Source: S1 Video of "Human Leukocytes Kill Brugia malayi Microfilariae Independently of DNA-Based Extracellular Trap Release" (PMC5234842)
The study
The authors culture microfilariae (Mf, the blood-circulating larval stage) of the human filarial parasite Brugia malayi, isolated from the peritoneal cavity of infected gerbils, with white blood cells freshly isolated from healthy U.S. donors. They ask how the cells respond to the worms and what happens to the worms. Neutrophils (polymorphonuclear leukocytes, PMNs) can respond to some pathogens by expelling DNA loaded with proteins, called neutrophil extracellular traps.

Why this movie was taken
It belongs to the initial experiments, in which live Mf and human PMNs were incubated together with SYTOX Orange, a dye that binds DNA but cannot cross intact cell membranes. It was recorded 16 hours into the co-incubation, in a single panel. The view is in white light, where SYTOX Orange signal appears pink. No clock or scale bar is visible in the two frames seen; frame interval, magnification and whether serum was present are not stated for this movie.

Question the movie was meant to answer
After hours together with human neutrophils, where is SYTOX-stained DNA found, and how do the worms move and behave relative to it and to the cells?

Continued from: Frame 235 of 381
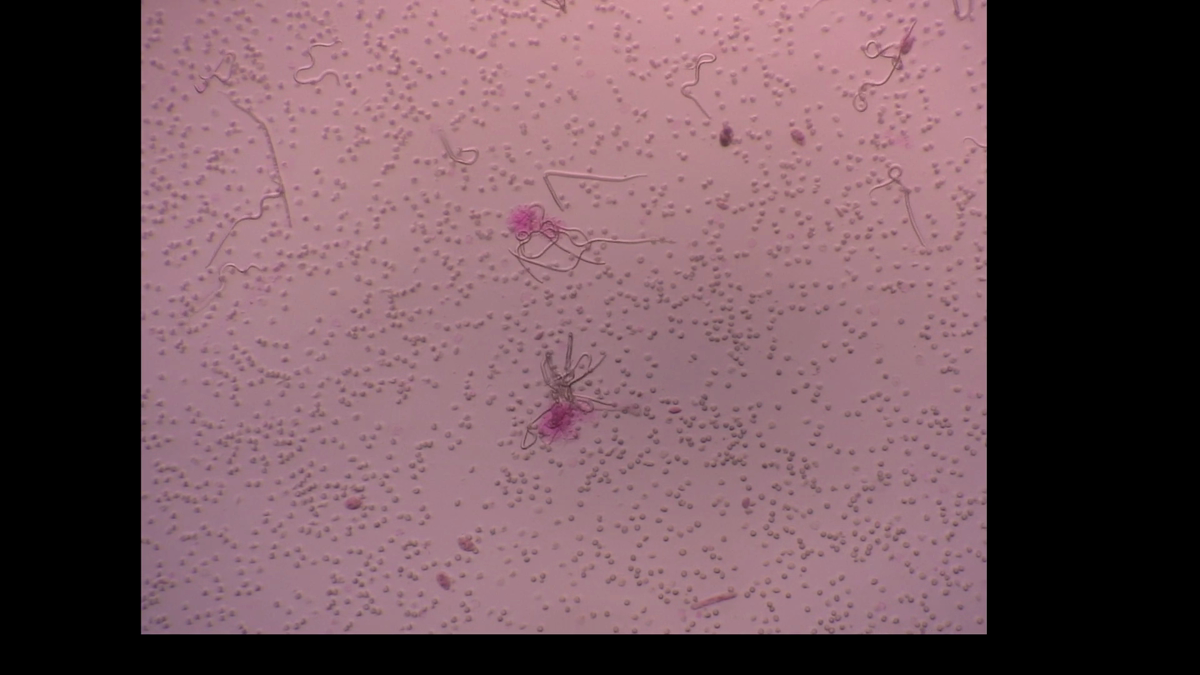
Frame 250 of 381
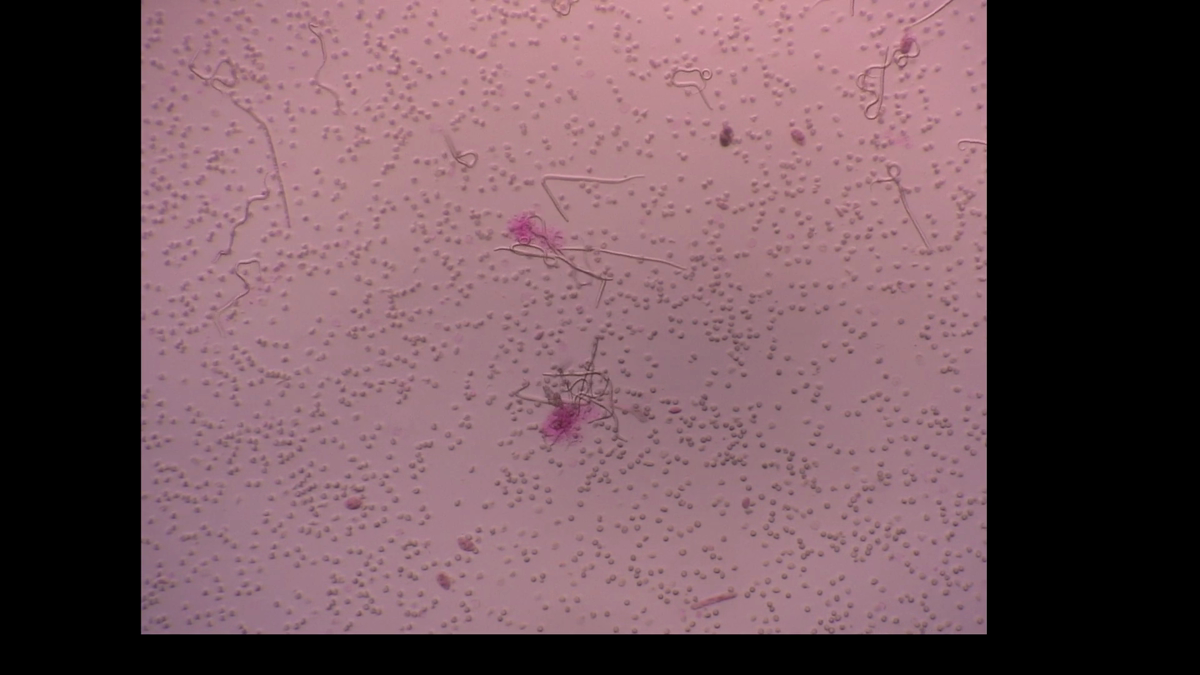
The upper microfilariae straighten forcefully against the hold and still do not escape. Their loops deepen beneath the knot, then abruptly flatten into long, nearly parallel bodies. One reaches farther from the knot while an end projects from the opposite side. Throughout, a small worm loop stays between the two SYTOX-positive lobes, the best sign yet of a body segment held where the DNA lies. During the straightening the lobes shift slightly towards the worms and look more frayed, as pulled, sticky chromatin should, though a change of focus could add to the frayed look.

The lower worms withdraw the far-side hairpin and fold their upright loops into a tight lattice, with one end reaching out again. Their cloud hardly moves, so vigorous folding does not always drag it. The stained strand on one side keeps about the same length and stays attached, so what it is remains undecided.

The bystander holds its bend almost unchanged, so pauses also occur outside the DNA, while other worms uncoil and recoil. The neutrophils remain scattered.

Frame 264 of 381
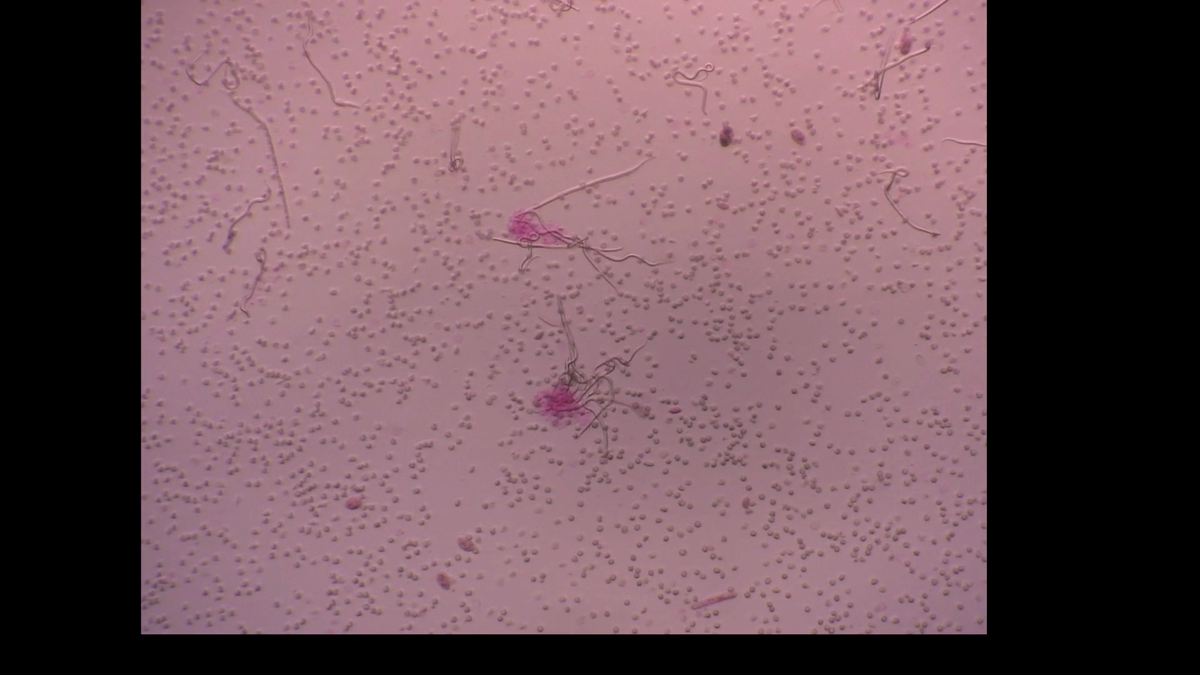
The long bystander now brings one end into the upper SYTOX-positive mass, giving the clearest test so far of whether exposed DNA can catch a new worm. Its bent end swings into the region between the two lobes; the kink then opens and the body straightens, leaving that end against the main lobe while the far end moves little. The cloud shows no obvious pull, so this is contact; capture would need the end to stay put when the worm next bends away.

The upper group's long reaching worm pulls back into waves and a small hook emerges beneath the knot, but the crossing region holds. The lower lattice opens: one or more bodies extend into a column that swings across, while others fan to one side. Their DNA shifts more than two cell widths toward the upper group and flattens. The shift begins before the column's tip passes close to an upper worm's end, so it does not need contact between groups, further evidence that the knot's own muscles move it. Worms elsewhere also coil and extend, while neutrophils remain scattered.

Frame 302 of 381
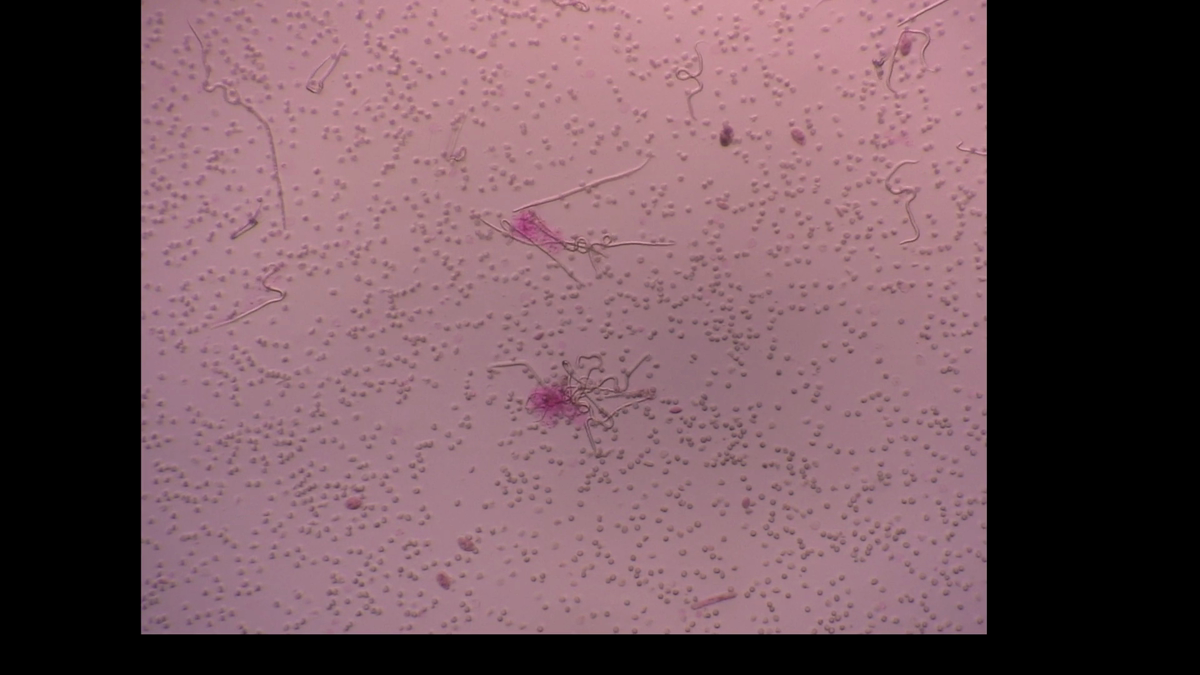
The bystander microfilaria leaves the upper DNA as easily as it arrived, so this contact did not become capture. It kinks sharply and lifts its end clear of the SYTOX-positive lobe, with no visible strand drawn after it, then straightens so the end rests at the cloud's edge again. Exposed DNA alone is therefore not enough to hold a vigorous worm on contact; probably a body must be threaded or wrapped in it, or this end never lay at the same depth.

The knotted worms remain held. In the upper group, one body runs straight through the DNA, which lengthens along it as the bundle tilts, while the ends beyond hook and then extend. The lower column collapses into loops, and a worm pushes out past the cloud's far side, bends at a right angle and swings its end away, while the cloud barely moves and looks frayed. That fits a body threaded through soft chromatin. Free worms still fold and uncoil, and neutrophils stay scattered.

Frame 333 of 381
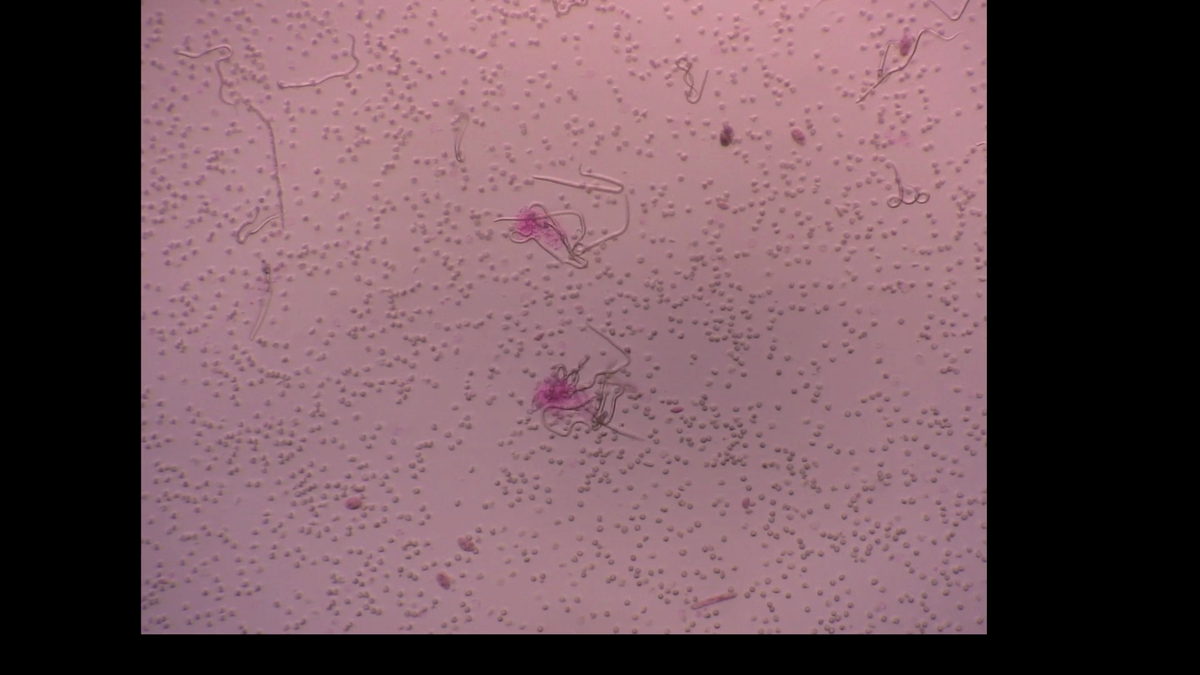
The bystander microfilaria now comes fully clear of the upper DNA, so its contact was not capture. Its body bends, lifts away from the SYTOX-positive lobe and closes into a hairpin as its far end swings up and over, with no visible strand following. Both ends of this worm are therefore mobile, so it is not simply pinned by one end. Contact is evidently too weak, or not close enough in depth, to hold a bending worm, while bodies already embedded or entangled remain restrained.

In the upper group, worm loops rise over the DNA and curl beneath it, nearly encircling it, while a long free end sweeps from an outward reach up toward the bystander. The two lobes hardly move, so the worms are wrapping around their own hold, which could tighten the tangle.

The lower worms first align into an extended column, then contract into loops, and their DNA shifts toward the upper group as this happens, again linking its movement to their muscle. The end beyond the cloud pulls in or folds beneath it, so the hold may permit some sliding. Worms elsewhere still coil and extend, and neutrophils remain scattered.

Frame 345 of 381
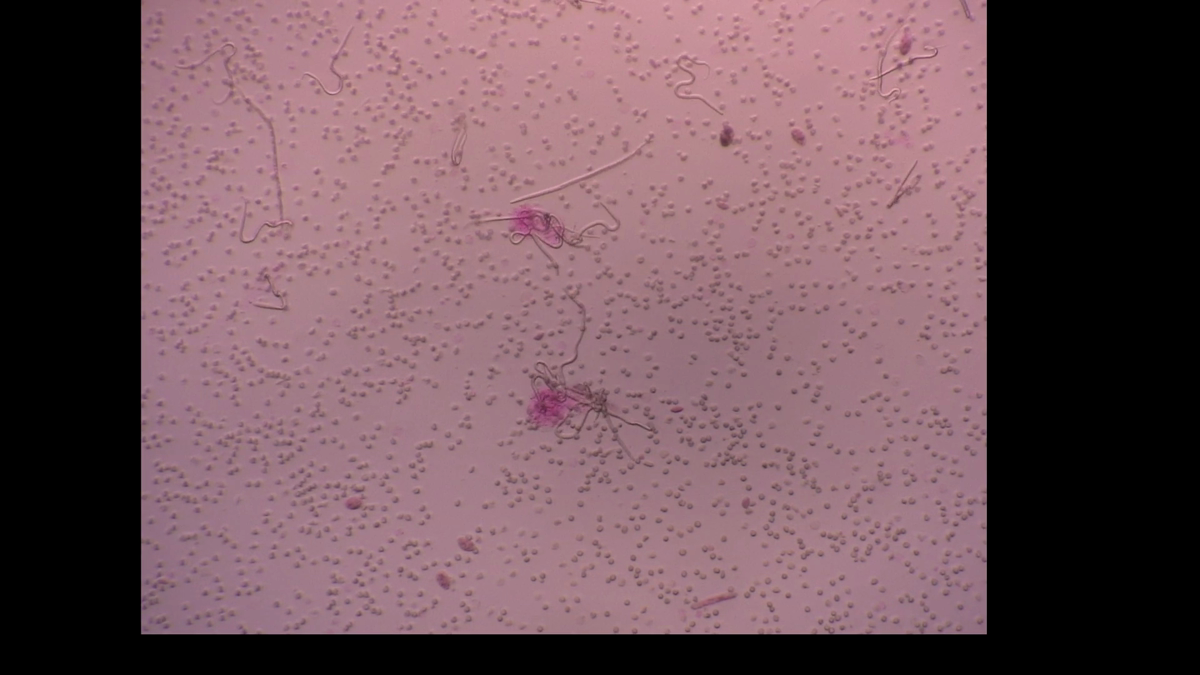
The upper microfilariae unwind the loop that had nearly encircled their DNA, so that wrapping was a reversible posture and did not visibly tighten the tangle. The long free end that reached up toward the bystander draws back into a hook, an opposite end keeps projecting past the cloud, and another emerges beneath. Small worm loops remain over the SYTOX-positive lobes, consistent with bodies held near their middles while both ends stay free to bend.

In the lower group, the bent arm straightens toward the upper group and stops short of contact, while other ends extend away from the cloud. Their DNA slides back and rounds up as this happens, reversing its earlier shift. Muscular unfolding probably releases or pushes this soft mass, though elastic recoil could help.

The bystander snaps from a hairpin to nearly straight, ending with one tip close to the upper cloud but no visible attachment. Other free worms also uncoil or fold, while the neutrophils stay scattered.

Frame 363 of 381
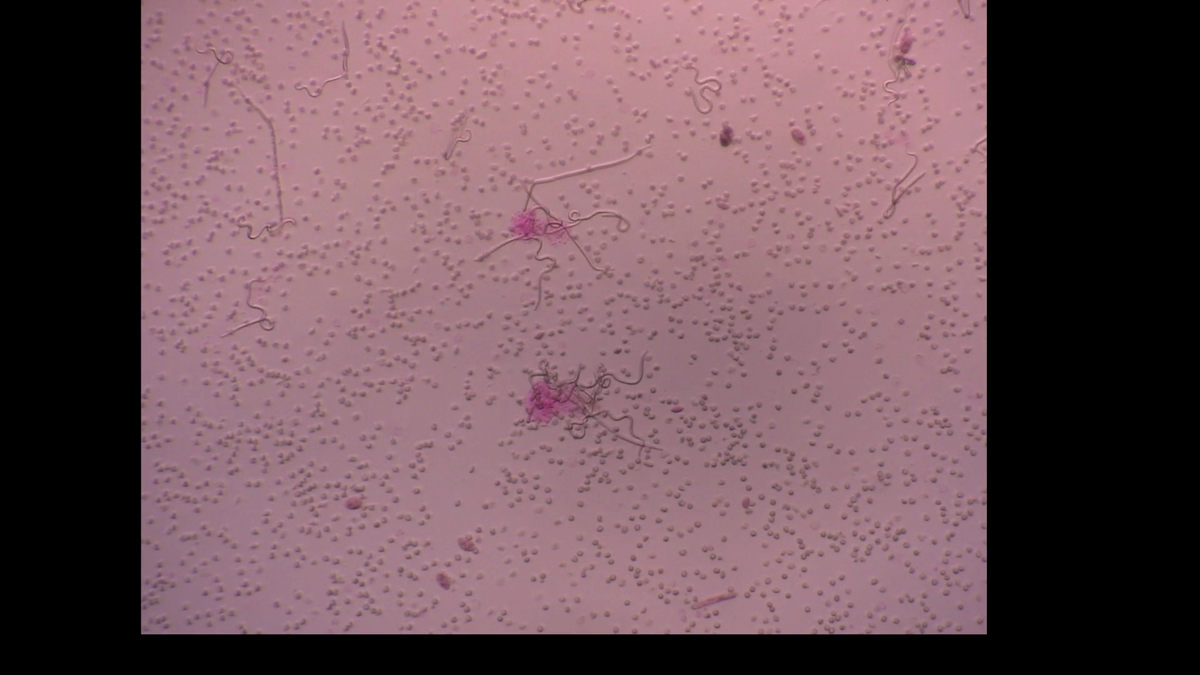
The upper microfilariae unfold from around their DNA until free ends radiate in several directions, yet their bodies still converge on it. As their loops open, the SYTOX-positive lobe among the crossing bodies becomes paler and more ragged while the main lobe stays nearly fixed. Spreading worms would thin a soft chromatin mass this way, though defocus could contribute.

In the lower group, a dense crossing beside the cloud loosens as its bodies straighten and fan apart, but they remain gathered at the DNA. Worm-on-worm crossings can therefore come undone where stain is sparse, which favours chromatin as part of the lasting hold. The arm reaching toward the upper group meanwhile folds back and aside, and the cloud shifts only slightly.

A knotted worm's end rises to the bystander, which then bends sharply and brings its tip to the upper cloud again. The bend persists, but earlier releases mean this is not yet capture. Free worms keep changing posture, and neutrophils stay scattered.

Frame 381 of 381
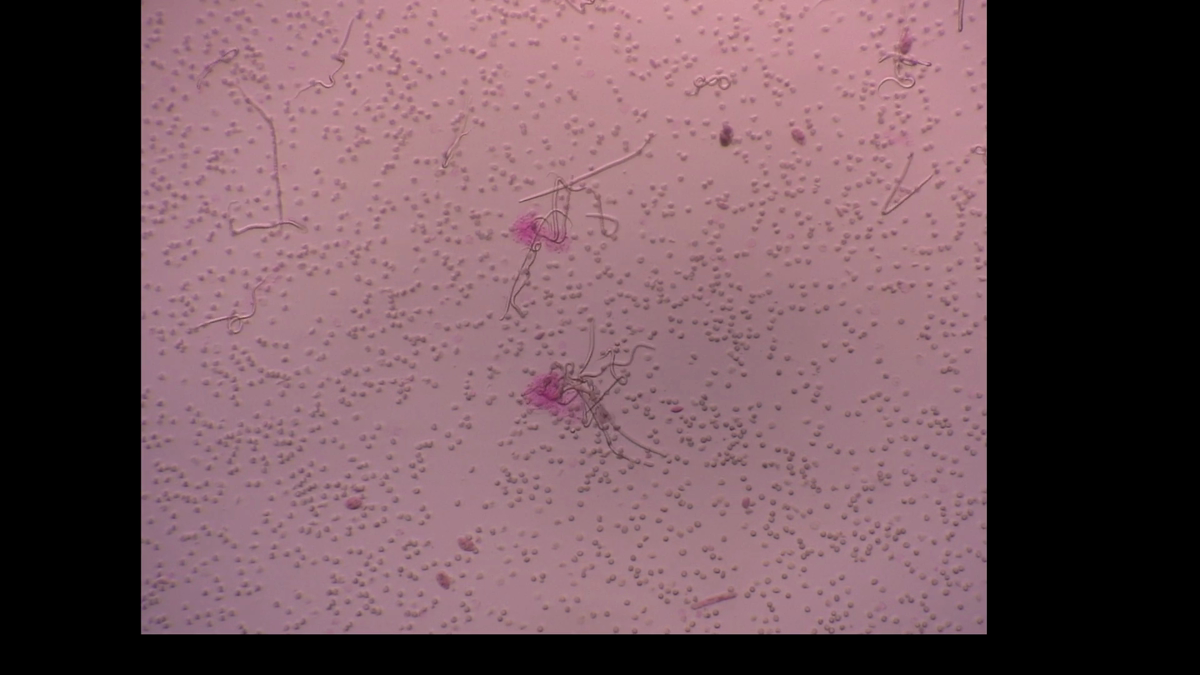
The bystander microfilaria breaks contact once more: its bent end swings out of the upper DNA and its body straightens, with no visible strand following. A knotted worm then rises across it, but neither drags the other, so brief contact with DNA or another worm again fails to hold it.

The other upper worms regroup around their hold. A long outstretched end folds back as upright loops form over the smaller SYTOX-positive lobe, while two ends swing together beneath the knot, yet both lobes barely move. The lower worms straighten into opposing bundles, one end rising toward the upper group, and their DNA shifts slightly that way while loops remain embedded in it. The lower mass now covers more area than at any earlier time, as expected if spreading worms open it out; this need not mean new DNA.

The movie ends with vigorous worms still gathered at localized DNA and scattered neutrophils that have hardly moved. Restraint without paralysis fits extracellular traps, but SYTOX cannot identify the DNA's source; granule-protein staining would test that. DNase would test whether DNA holds the worms, as it did for *Dirofilaria* microfilariae entrapped by canine neutrophils (PMC5951940).

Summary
*Brugia malayi* microfilariae are too large for a neutrophil to engulf, so neutrophils must act from outside, possibly by releasing sticky chromatin. Sixteen hours into co-culture, SYTOX-positive DNA is concentrated in two diffuse masses, each entangled with several living worms (frame 1). Through frame 381, body-wall muscle keeps bending, looping and straightening these worms, yet both groups remain gathered at their DNA. The upper mass has a dense and a fainter lobe from the first frames (about 4–37); they merge as worms fold over them and show again from about frame 76. The lower mass shifts by up to about three cell widths and changes shape as its worms move, for example around frames 88–98, 185–195, 224–235 and 250–261. The groups touch and separate at about frames 84–98, 180–192, 206 and 216–224 without merging. A bystander worm contacts the upper DNA and leaves it repeatedly (about frames 13–16, 258–284, 288–314 and 357–366). The scattered neutrophils hardly move, except a few along the worms' paths. This looks like restraint without paralysis, probably by chromatin together with worm-on-worm tangling. Frame interval is not stated, so these times are frame numbers.

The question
The movie answers partly. It clearly shows where dense exposed DNA lies: mainly in two masses at worm aggregates (frames 1, 82, 211, 302 and 381), with smaller stained bodies and faint patches elsewhere. White light cannot show whether single cells or thin DNA strands are stained; in a fluorescence series from the same study, most cell-sized bodies became SYTOX-positive within hours. The movie also clearly shows that worms in the DNA are alive and vigorous but do not leave during the recording. It does not prove that DNA holds them, because tangling could contribute and most worms outside the masses also bend within about a body length of where they began. SYTOX cannot show that the DNA came from neutrophil extracellular traps, and one time window cannot show when it was released or whether the worms later die. In a related system, canine neutrophil traps entrapped *Dirofilaria* microfilariae without killing them over 72 hours, and DNase abolished the entrapment (PMC5951940). The lack of recruitment is weak evidence: the recording may be short, and cultured human neutrophils typically enter apoptosis within 24 hours (PMC11706505).

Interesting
Brief contact does not capture. The bystander touches the DNA repeatedly and leaves with no visible strand. Capture may need threading, several worms or fresher chromatin. I am fairly confident of the releases, less so of true contact, since depth is unresolved. Confocal imaging while adding worms to preformed traps would test this.

Worms without a visible cloud also stay in place. The bystander swings one end at frames 258–284 and the other at 310–339, yet returns to the same place, and other worms thrash around steady patches. Bending on a smooth dish may give no net travel, or thin DNA invisible in white light, or the sheath, may tether them. I am confident of the lack of travel and guessing at the cause. Worms without neutrophils, or with DNase, imaged in fluorescence, would test it.

The DNA masses deform and shift but stay cohesive under repeated pulling. Proteins may crosslink the chromatin, or cells and debris may reinforce it. I am confident of the cohesion, not its basis. DNase or protease treatment during imaging, with granule-protein and histone staining, would test it.

